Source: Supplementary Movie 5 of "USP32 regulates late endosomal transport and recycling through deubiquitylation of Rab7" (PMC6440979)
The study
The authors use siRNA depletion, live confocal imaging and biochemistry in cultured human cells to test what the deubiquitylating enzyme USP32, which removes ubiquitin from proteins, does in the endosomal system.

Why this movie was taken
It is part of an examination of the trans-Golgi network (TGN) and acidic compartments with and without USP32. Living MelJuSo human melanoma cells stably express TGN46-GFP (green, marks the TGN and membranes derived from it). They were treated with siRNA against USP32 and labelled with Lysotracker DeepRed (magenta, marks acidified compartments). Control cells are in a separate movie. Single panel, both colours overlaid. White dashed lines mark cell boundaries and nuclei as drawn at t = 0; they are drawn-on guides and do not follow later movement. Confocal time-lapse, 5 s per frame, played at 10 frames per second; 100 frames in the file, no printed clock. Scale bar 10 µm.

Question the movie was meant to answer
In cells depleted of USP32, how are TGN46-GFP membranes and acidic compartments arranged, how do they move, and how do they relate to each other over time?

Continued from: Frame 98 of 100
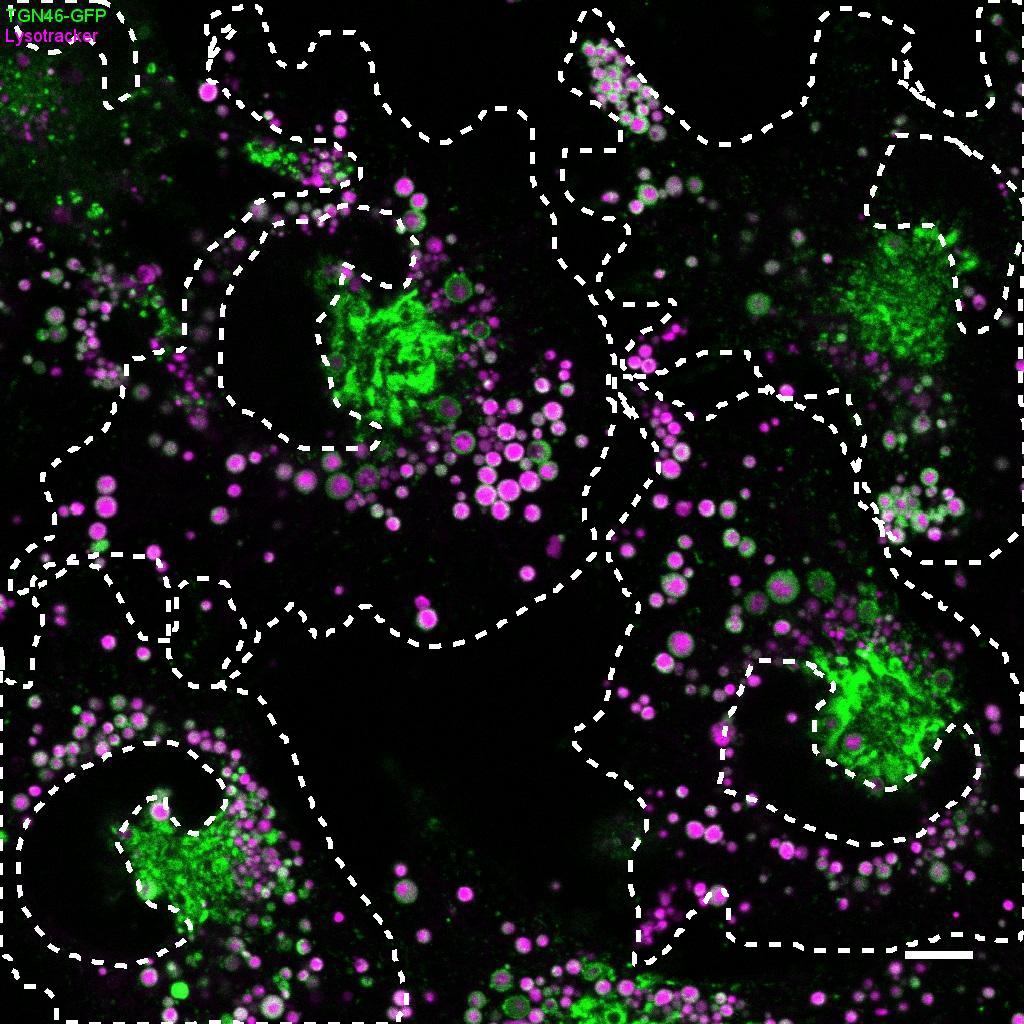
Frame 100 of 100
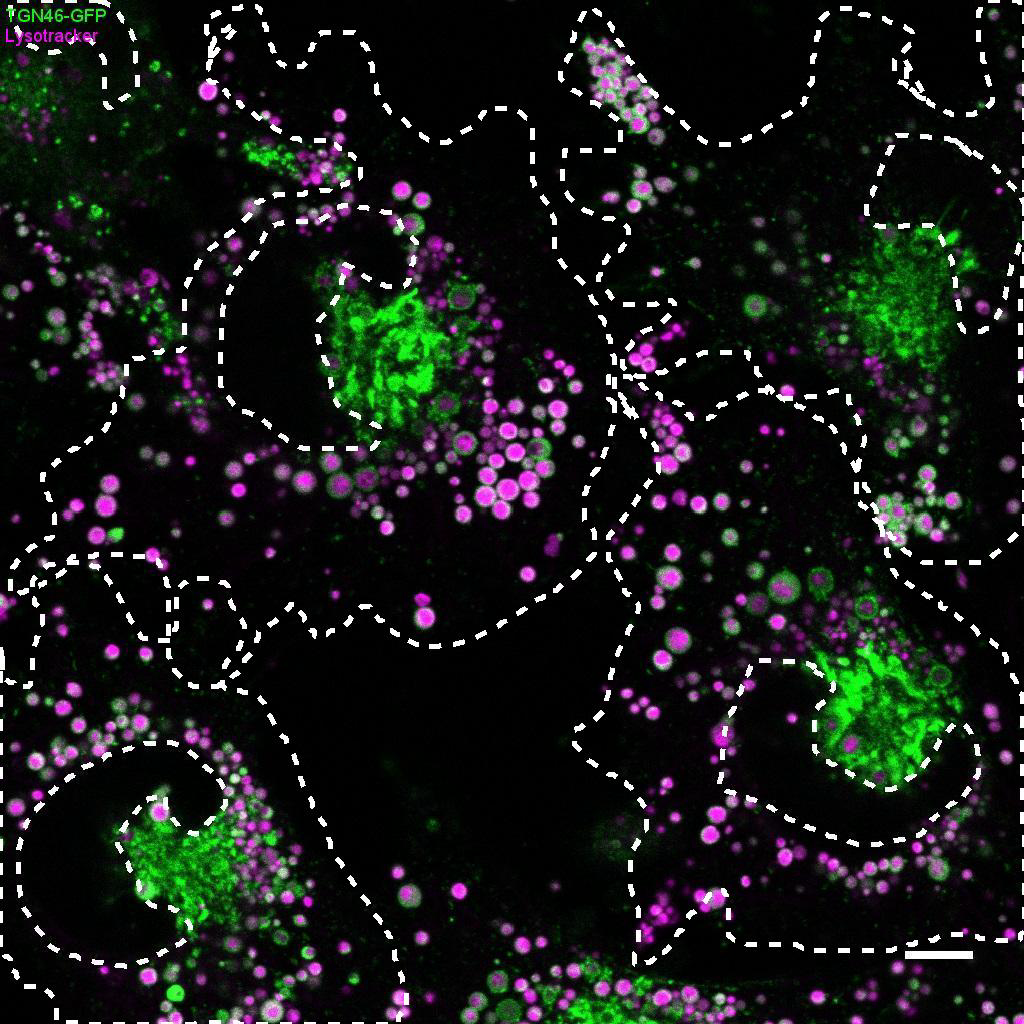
The compartments of these USP32-depleted cells keep moving in short bursts to the end, and adjacent ones still do not visibly merge. In the last 10 seconds, a small TGN46-rich body with little Lysotracker near the edge of the upper-left cell travels about 3 µm past an acidic vesicle. This is roughly 0.3 µm/s and probably motor-driven. Below the lower-right nucleus, two acidic vesicles swing from side by side to stacked, mostly within 5 seconds, yet stay paired, which fits a loose tether.

Above that cell's TGN, the reopened ring, briefly filled with TGN46, turns hollow again and reveals a faint Lysotracker core. My label "Lysotracker-poor" therefore means weakly acidic or focus-dependent, not necessarily unacidified. The flank ring and embedded vesicle barely move.

Depletion thus leaves the TGN as one mass, though broader than in the companion control cells, with TGN46 on most acidic compartments rather than few. Median acidic-vesicle displacement is similar in the two fields, about 0.8 and 0.7 µm per 30 seconds. With USP32 lost, the striking change is where TGN46 resides, rather than whether endosomes can move.

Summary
TGN46 cycles between the TGN, plasma membrane and endosomes, while endosomes acidify as they mature. In these USP32-depleted cells, TGN46-GFP fills a broad, coherent juxtanuclear TGN and also rims most acidic vesicles from the first frame to the last (495 s). Most vesicles are 1–2 µm across, about a fifth exceed 2 µm, and the largest reach about 4 µm.

The compartments move in short bursts, probably through intermittent, opposing microtubule motors. Median displacement is about 0.8 µm per 30 s, with little net bias toward or away from the TGN. In the bottom cell, a large ring travels about 9 µm outward (0–30 s), returns about 5 µm (60–90 s), runs out again (120–160 s), then comes back about 5 µm (320–355 s) and stays against a more acidic neighbour for about two minutes without merging. The TGN holds its place but extends transient tubules: near 195 s in the lower-left cell, about 12 µm long at 200–220 s in the bottom cell, and near 255 s in the lower-right cell. Some swollen rings show short TGN46 buds or tufts (near 140 and 425–445 s). An acidic vesicle embedded in the TGN dims and recovers as TGN46 across its face does the opposite, so focus explains much of the apparent change in acidity. I saw no definite fusion; possible bud scission is unresolved.

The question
This movie answers the arrangement and movement parts clearly. The TGN is one mass beside the nucleus, and TGN46-rimmed acidic compartments surround it and gather toward the cell edges (frames 1, 25, 52, 72, 100). They move both ways between pauses (frames 1–33, 65–72, 89–98). TGN46 rims travel with their lumens, so both labels mark the same organelle, and TGN-apposed compartments remain distinct (frames 80–100). The companion control movie differs: TGN46 stays nearly confined to small TGNs (about 45–70 µm², against 300–400 µm² here). Only about one acidic vesicle in six carries it at the first frame, against four in five here, and 7% rather than 19% exceed 2 µm, while median motility is similar. Depletion is thus associated with TGN46 accumulating on endosomes and a broader TGN, not with arrest. One field per condition and unknown display scaling limit the numbers. Impaired retrieval is plausible but unmeasured, and small carriers could be missed in one plane every 5 s.

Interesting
1. Some of the largest rings hold weak, off-centre or patchy Lysotracker, whereas many smaller vesicles are filled. They may be swollen, incompletely acidified or hybrid endosomes. In another movie of USP32-depleted cells, GFP-Rab7 rims many acidic vesicles, so late endosomes are likely among them. Moderate confidence in the pattern, low in the cause. Test with ratiometric pH imaging in z-stacks, plus Rab7, LAMP1 and EEA1 markers.

2. Swollen rings carry TGN46 buds and tufts that persist for seconds. They could be retrieval tubules that form but fail to resolve, or carriers docking from elsewhere. Moderate confidence that they exist, low in direction. Test with faster imaging of TGN46 with retromer or sorting-nexin markers, scoring bud lifetime in control and depleted cells.

3. Acidic compartments touch without visible merging. The upper-left pair meets near 60 s, parts for minutes, meets again from 320 s, then opens and closes gaps of 1–2 µm; the two large bottom-cell compartments stay in contact longer. This could reflect loose tethering without completed fusion, or crowding. High confidence in repeated contact, low in mechanism. Test with content-mixing assays and photoactivated single vesicles, with and without HOPS or Rab7 perturbation, in control and USP32-rescued cells.

